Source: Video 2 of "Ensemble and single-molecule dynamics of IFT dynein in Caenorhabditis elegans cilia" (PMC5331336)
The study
The authors use sensitive fluorescence microscopy in living, anaesthetised young adult C. elegans to measure how IFT dynein, a motor of intraflagellar transport, behaves in phasmid chemosensory cilia, both in groups and as single molecules.

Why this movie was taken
It gives examples of single-motor behaviour. Strain EJP210; single-molecule imaging used XBX-1 (IFT-dynein light intermediate chain) tagged with photoactivatable GFP, with only a few copies photoactivated so that individual motors appear as bright spots (greyscale). Epifluorescence; the general imaging rate is 152 ms per frame. Playback is 2x real time; scale bar 1 µm (1000 nm). The first and last frames differ in crop and red number, so the file probably joins several clips, with the clock likely restarting. Circles and lines appear to be tracking overlays; the meaning of their colours and of the red numbers is not stated. Base and tip are not labelled in the frames shown.

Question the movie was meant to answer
How do individual IFT-dynein motors behave over time in the cilium, and does their behaviour differ between motors?

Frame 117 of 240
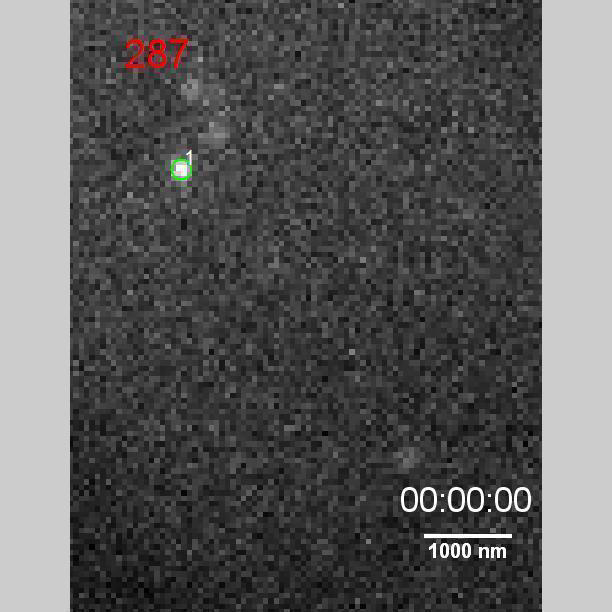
IFT dynein is the motor that returns intraflagellar transport trains from ciliary tip to base, followed here in phasmid cilia, the microtubule-filled sensory endings of tail chemosensory neurons. Earlier work shows that kinesin-II drives trains over the first few micrometres and hands over to OSM-3, while dynein alone powers the return (PMC9300729), having ridden tipward as cargo. Photoactivating only a few XBX-1::PA-GFP copies separates individual dyneins that ensemble imaging would blend.

The opening clips show both directions of travel. In the one titled anterograde, a dynein is carried about 1.6 µm in 3.3 s, near 0.5 µm/s for most of the run, as expected for trains near the base. In the one titled retrograde, in another field, a dynein runs 1.2 µm in 1.4 s, almost halts for about 1 s, then moves on near 0.3 µm/s and stops, probably at the base.

The clip now starting is titled a diffusive trajectory at the ciliary base and shares the retrograde clip's field. At its zero time the tracked dynein is compact, so it moves little during this exposure; one frame cannot show diffusion. Fainter patches within about 1 µm lie where the retrograde motor stopped, so they are probably other dyneins at a base. Another patch over 4 µm away lies toward the tip.

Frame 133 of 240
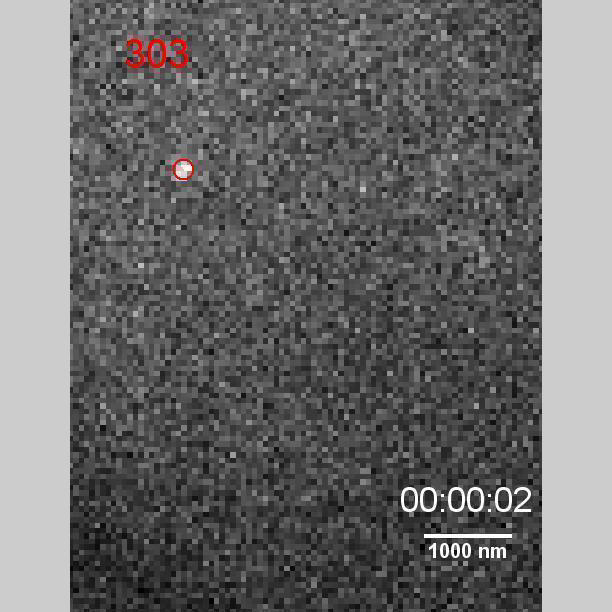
The tracked dynein is confined at the ciliary base: over about 2.4 s it stays compact and within 0.1 µm, with no net movement. Its spread does not grow with time, so in this stretch it behaves more like a held motor than a freely diffusing one, although the clip's title classes the whole trajectory as diffusive. A train at 0.5 µm/s, like the anterograde example, would have carried it over a micrometre. Other work on phasmid cilia describes dynein diffusing on the dendritic side of the base, then docking in a narrow zone and pausing for seconds on assembling trains before entry (PMC11043347). Docking of that kind would fit, as would diffusion inside a very small compartment; trains are unlabelled here, so the frames cannot separate them.

Of the neighbouring dynein sites, one fades within the first second, while another about 0.9 µm away keeps reappearing at the same place. It is probably a site that holds dynein, either one blinking motor or several in turn. Changing display contrast prevents reading the tracked spot's fluctuations as dynein binding or loss.

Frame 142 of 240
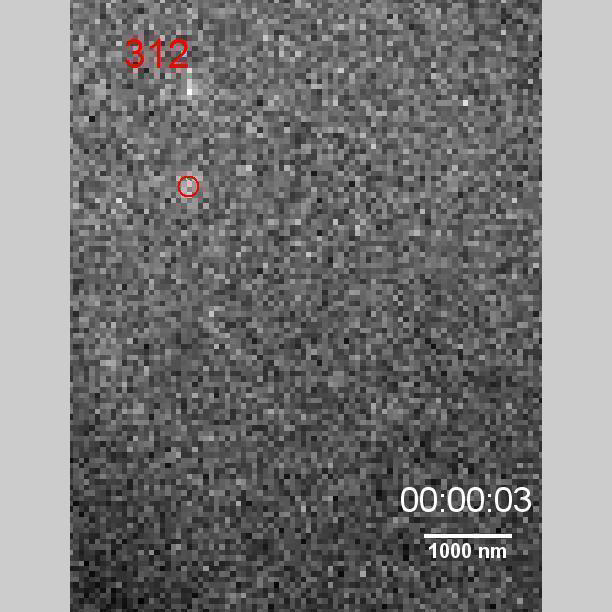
The tracked dynein leaves its confinement and creeps along the cilium, away from the base. It shifts in one direction by about 0.2 µm in 1.4 s, well beyond its earlier jitter, averaging near 0.15 µm/s. This is opposite to the direction of the retrograde example in the same field, so it is tipward. A neighbouring dynein site stays fixed meanwhile, so worm drift is not the cause. The title calls this motor diffusive, and so short a shift could be slow, confined diffusion. It would also fit dynein starting to enter as cargo: in other work IFT dynein moves slowly near the base and speeds up through the transition zone (PMC11043347). The frames cannot decide between these.

Its signal falls to about half in the last frames, through bleaching, defocus or fluorophore fluctuation, so its late position is less certain.

About 1 µm behind it, labelled dynein disappears for roughly half a second and returns at the same spot as before. That favours a blinking or revisited binding site at the base over a motor arriving by transport.

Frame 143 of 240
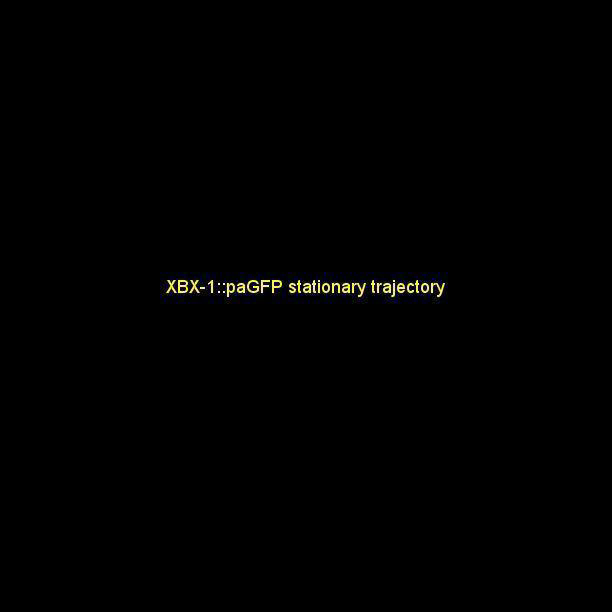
No dynein can be followed here: the movie breaks between clips, and the next one is announced as a stationary XBX-1::PA-GFP trajectory. The previous motor's fate is therefore unknown. Its track ended with a weak signal, which does not show that it bleached or detached.

The title tells us that the authors treat lack of net travel as a class of dynein behaviour, separate from the anterograde, retrograde and base-diffusive examples already shown. A stationary dynein could be held on a stalled train, tethered to the axoneme or membrane, or docked in an inactive state.

The contrast with the last clip is instructive. The motor titled diffusive also sat within 0.1 µm for over 2 s before shifting about 0.2 µm, so a short look at one dynein cannot easily tell slow, confined diffusion at the base from true holding. The stationary example needs to stay within its localisation jitter for its whole track to deserve the separate name.

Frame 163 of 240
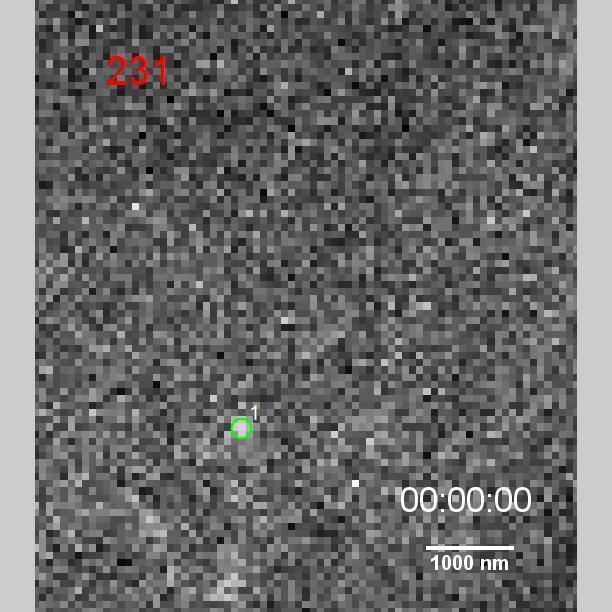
A different dynein is now being followed: one XBX-1::PA-GFP spot stands out at this clip's zero time, the example announced as stationary. Its light fills only about three pixels, roughly 0.25 µm, so the motor probably moved little during the exposure, as expected if it is held on a structure. That it stays put is so far the title's claim, since one frame has no displacement to measure. At about 1 µm/s, a train-borne dynein would shift about 0.15 µm, nearly two pixels, per exposure, so the next few frames should separate holding from transport.

The field matches that of the anterograde example, where dynein ran away from the fainter patches now lying about 1.5-2 µm from the tracked spot. Those patches therefore lie on the base side and probably mark dynein near the bases of the two neighbouring phasmid cilia. The tracked motor would then sit roughly a micrometre or two from a base, in the early part of a cilium. A tethered motor, one on a stalled train and one paused between runs all remain possible.

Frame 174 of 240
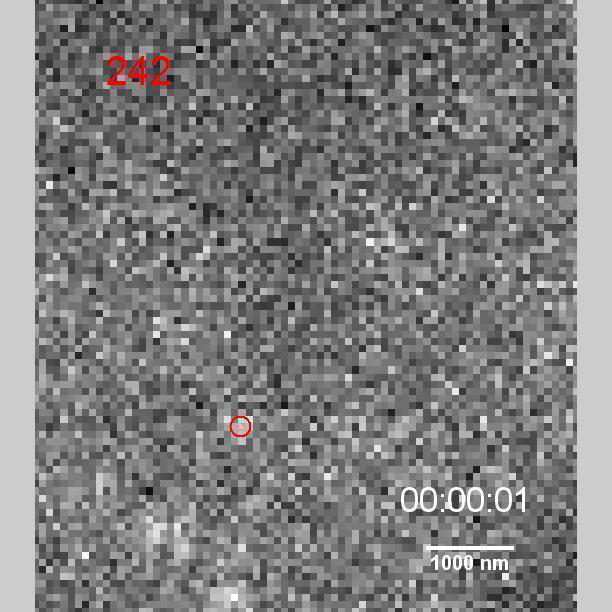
This dynein is being held in place. Over about 1.7 s its XBX-1::PA-GFP spot stays compact and wanders by little more than a pixel, about 0.1 µm at most, moving back and forth with no direction. A train at 1 µm/s would have carried it some 1.7 µm, and even one-dimensional diffusion at 0.1 µm²/s would typically have spread it over about 0.6 µm. The frames therefore now support the title's claim. The motor is probably attached to the axoneme, to another anchored structure or to a stalled train, though a long pause between runs remains possible.

One of the fainter patches on the base side, about 1.5 µm away, repeatedly sharpens into a compact spot at nearly the same site, making labelled dynein there more likely than background. It could be one blinking, confined motor or several visiting in turn. With both sites steady, worm drift is negligible here, so the tracked motor's immobility is real.

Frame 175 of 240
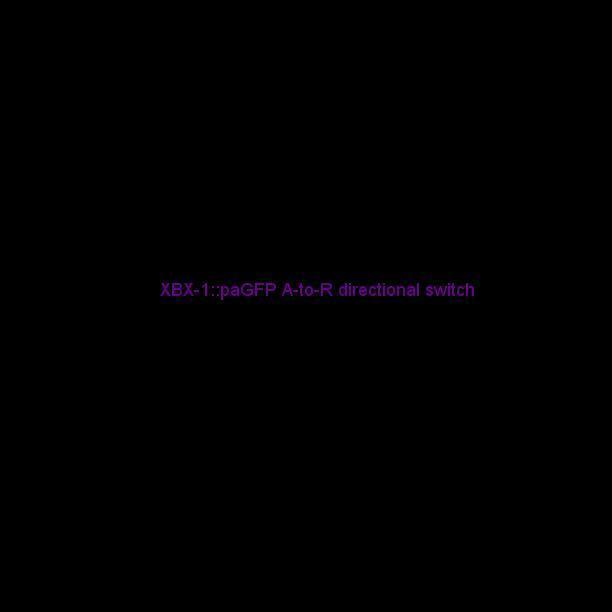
No dynein is visible at this break between clips, so how long the last motor stayed held is unknown; its roughly 1.7 s of immobility is only a minimum. The next example is titled an "A-to-R directional switch", which the earlier anterograde and retrograde titles make clear: a dynein carried tipward that then returns towards the base.

The motor must pass from being kinesin cargo to moving with dynein-driven transport. In Chlamydomonas, dynein rides tipward trains in an inactive form, and trains are remodelled at the tip before returning (PMC5662288). In C. elegans, pausing and reversal along the axoneme are described as frequent (PMC5662288), so the turn need not be at the tip. A turn could mean dynein activating on its train, or leaving it and joining a returning one. A turn short of the tip would show that dynein need not reach the end to reverse, and a pause at the turn would fit an exchange or activation step. None of this has been seen yet.

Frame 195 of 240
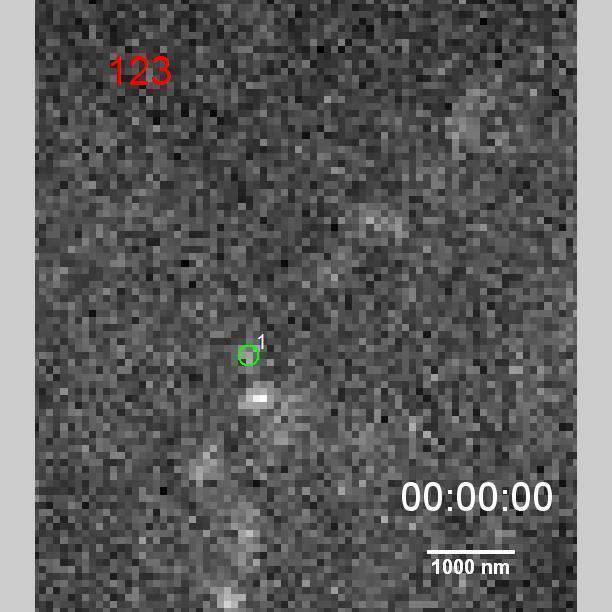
The dynein chosen to illustrate the A-to-R switch has only just entered its track, so neither a tipward leg nor a turn can be seen yet. At the clip's zero time its XBX-1::PA-GFP signal is barely above background, unlike the compact start of the stationary example. A train-borne motor at about 1 µm/s would spread its light over roughly two extra pixels per exposure, so transport could contribute to the faintness, but defocus or a dim fluorophore state would look the same.

A much brighter, compact spot lies about 0.5 µm away on the base side, probably another labelled dynein that is moving little during this exposure. Whether the two share a train or a cilium is unknown.

Fainter patches extend on both sides in a loose, bent row several micrometres long. The field matches the anterograde example, whose dynein ran from almost this same place, so the tip lies along the single row and the base where patches split into two groups. That arrangement fits the paired phasmid cilia, with separate bases that converge toward the tip. A first leg along the row would be tipward.

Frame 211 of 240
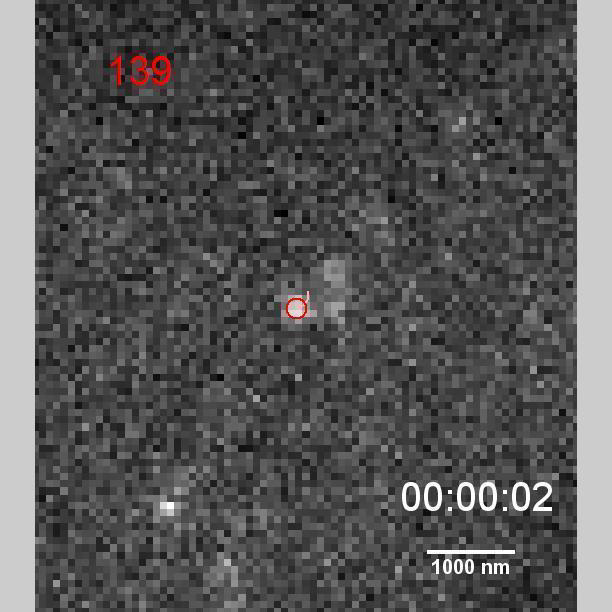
The dynein rides a steady run and then reverses, so its direction switch is now visible. Over about 1.8 s it moves some 1.0 µm at about 0.55 µm/s, with no obvious pause, along the same path and in the same direction as the titled anterograde run. This leg is therefore tipward, with dynein presumably carried by kinesin. Anterograde transport in phasmid cilia is reported at about 0.5 µm/s near the transition zone, rising farther out (PMC9300729).

It then turns within a few frames, without a resolved pause, and backs up almost 0.25 µm at about 0.4 µm/s, more than the stationary motor's jitter. That is slower than the 0.9 µm/s start of the retrograde example, as might occur while dynein engages or changes trains; diffusion after release could also give so short a return.

XBX-1 signal extends over 2 µm past the turn, and the anterograde example travelled about 0.5 µm beyond it, so this dynein probably reversed before the tip. The motor stays bright while running, so motion is unlikely to explain its faint start. A spot about 0.8 µm behind drifts the same way at only about 0.4 µm/s, so it probably rides separately.

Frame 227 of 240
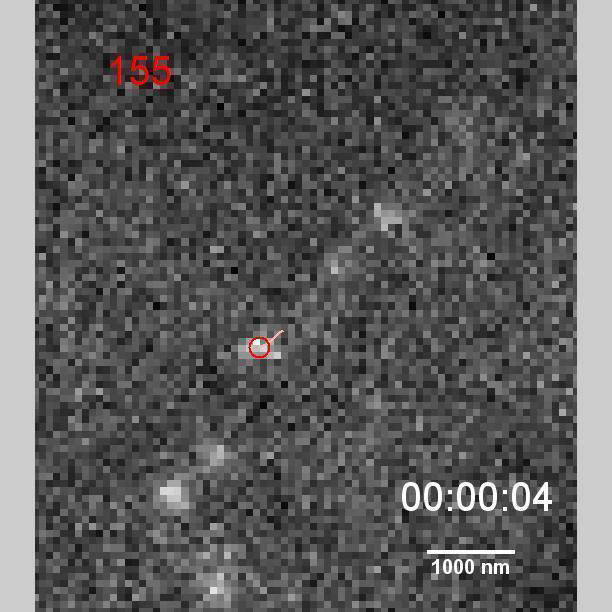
The dynein has committed to the return direction, but its trip is broken by a pause. It first moves another 0.25 µm away from its turning point, then holds within about a pixel for roughly 1.1 s as a compact spot. It then sets off again the same way, covering about 0.3 µm in the last 0.6 s, near 0.55 µm/s. This repeated direction makes simple diffusion after release less likely than I allowed earlier. A dynein that has detached from its tipward train could wait on the axoneme before engaging or joining a returning train; a train stalled by opposing motors would look the same. The retrograde example also halted for about a second mid-return, so such pauses are not special to the turn.

Another XBX-1 spot, just tipward of the tracked motor, moves the opposite way, by about 1 µm at roughly 0.7 µm/s, before stalling. Tipward traffic therefore continues past the place where the tracked motor turned, and whole-worm drift cannot explain both. Shifting spots about 1.5-2.5 µm ahead of the tracked motor lie near the forked base end and may be dynein waiting at or just leaving a base.

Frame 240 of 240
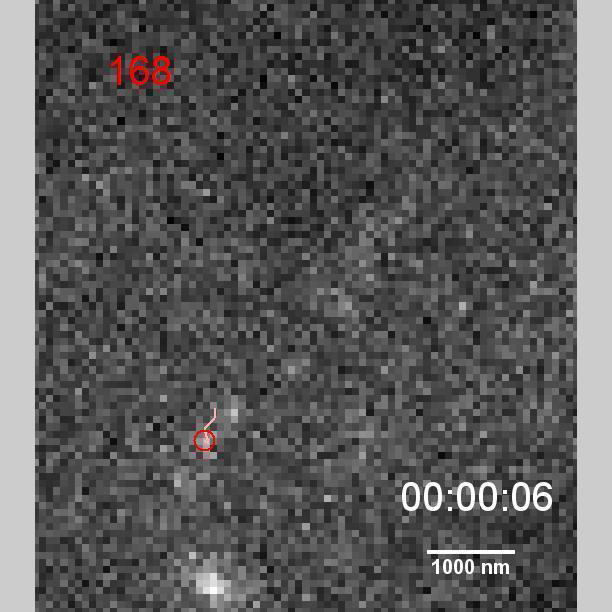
The dynein's return continues and covers about 1.2 µm the same way in 2 s. It first holds for about 0.5 s, then steps 0.26 µm within one frame and runs near 0.7 µm/s. With its earlier backward steps the track has come back about 2.1 µm, well past where it began, which is hard to get by diffusion. Either the motor is pulling on a returning train or it rides one driven by other dyneins. Its signal roughly halves at the abrupt step, more than such motion should smear it, and later another spot trails it by about 0.4 µm. The same molecule probably continues, but loss of one of two labelled copies or a handover to a neighbouring dynein cannot be excluded, so the final position is less certain.

Ahead, near the forked base end, a bright XBX-1 spot creeps the opposite way, tipward, by about 0.25 µm at roughly 0.15 µm/s, then dims, while another site farther on stays put. This fits other work in which dynein docks at the base and first moves slowly as it enters (PMC11043347).

Together, the clips show that single dyneins can travel either way, linger at the base, stay held, or reverse, apparently short of the tip.

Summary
Intraflagellar transport moves trains along ciliary microtubules. Earlier work shows that kinesin-II and OSM-3 carry trains tipward with dynein as cargo, and that dynein then powers their return to the base. Sparse XBX-1::PA-GFP activation let single dyneins be followed in five titled clips; clip times restart. In the anterograde clip, a dynein moved about 1.6 µm tipward in 3.3 s, mostly near 0.5 µm/s. In the retrograde clip, another ran baseward near 0.9 µm/s for 1.2 µm, nearly halted for about 1 s, then continued near 0.3 µm/s. In the clip titled diffusive at the ciliary base, a dynein stayed within 0.1 µm for about 2.4 s, then crept about 0.2 µm tipward before its signal weakened near 3.8 s. In the stationary clip, a dynein stayed within about 0.1 µm for 1.7 s, so it was probably held on a structure. In the A-to-R clip, a dynein ran about 1.0 µm tipward near 0.55 µm/s and reversed at about 1.8 s. It backed up 0.5 µm, paused for about 1.1 s, and resumed near 4.3 s. By 6.8 s the track had returned about 2.1 µm, at roughly 0.7 µm/s late on.

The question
The movie answers by example. Individual dyneins do differ: one was carried tipward (frames 21-43), one returned with a halt (64-96), one lingered and crept at the base (117-142), one stayed put (163-174), and one travelled, turned, paused and returned (195-240). The last also shows that a single dynein can change behaviour within seconds, so these are probably states a motor passes between rather than fixed types. The movie cannot say how common each behaviour is, because these are chosen examples and tracks are short. Direction is well supported: the A-to-R, stationary and anterograde clips share one field, the retrograde and base clips another, and the dynein signal forks at one end, as the paired ciliary bases do. Trains are unlabelled, so attachment is inferred.

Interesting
First, the switching dynein turned roughly 3 µm from the forked base end, with XBX-1 signal over 2 µm beyond it, while the anterograde example and a neighbouring spot went past that place. Dynein therefore need not reach the tip to reverse. I am fairly sure, though the two cilia overlap there. Phasmid cilia are taken as about 7.5 µm long (PMC9300729), and reversals along the axoneme are described for C. elegans but rarely for Chlamydomonas (PMC5662288). Marking the tip in a second colour and mapping turns would test this.

Second, its return was interrupted by a 1.1 s pause, then continued the same way; the retrograde example also halted. The motor may have waited to engage or join a returning train, or its train may have stalled. The pause is clear, but the cause is a guess, and halved signal at a late step leaves the track's identity after 5.3 s less certain. Imaging single dyneins with a labelled train protein such as OSM-6 would show whether both stop together.

Third, tipward creeping near 0.15 µm/s appeared in the base clip's tracked motor and in a spot near the base late in the A-to-R clip. Other work finds that dynein docks at the base, pauses for seconds and enters slowly (PMC11043347), which would fit, but the authors' title for the first is diffusive. I have low confidence; longer tracks, displacement analysis and a transition-zone marker such as MKS-5 would distinguish these.

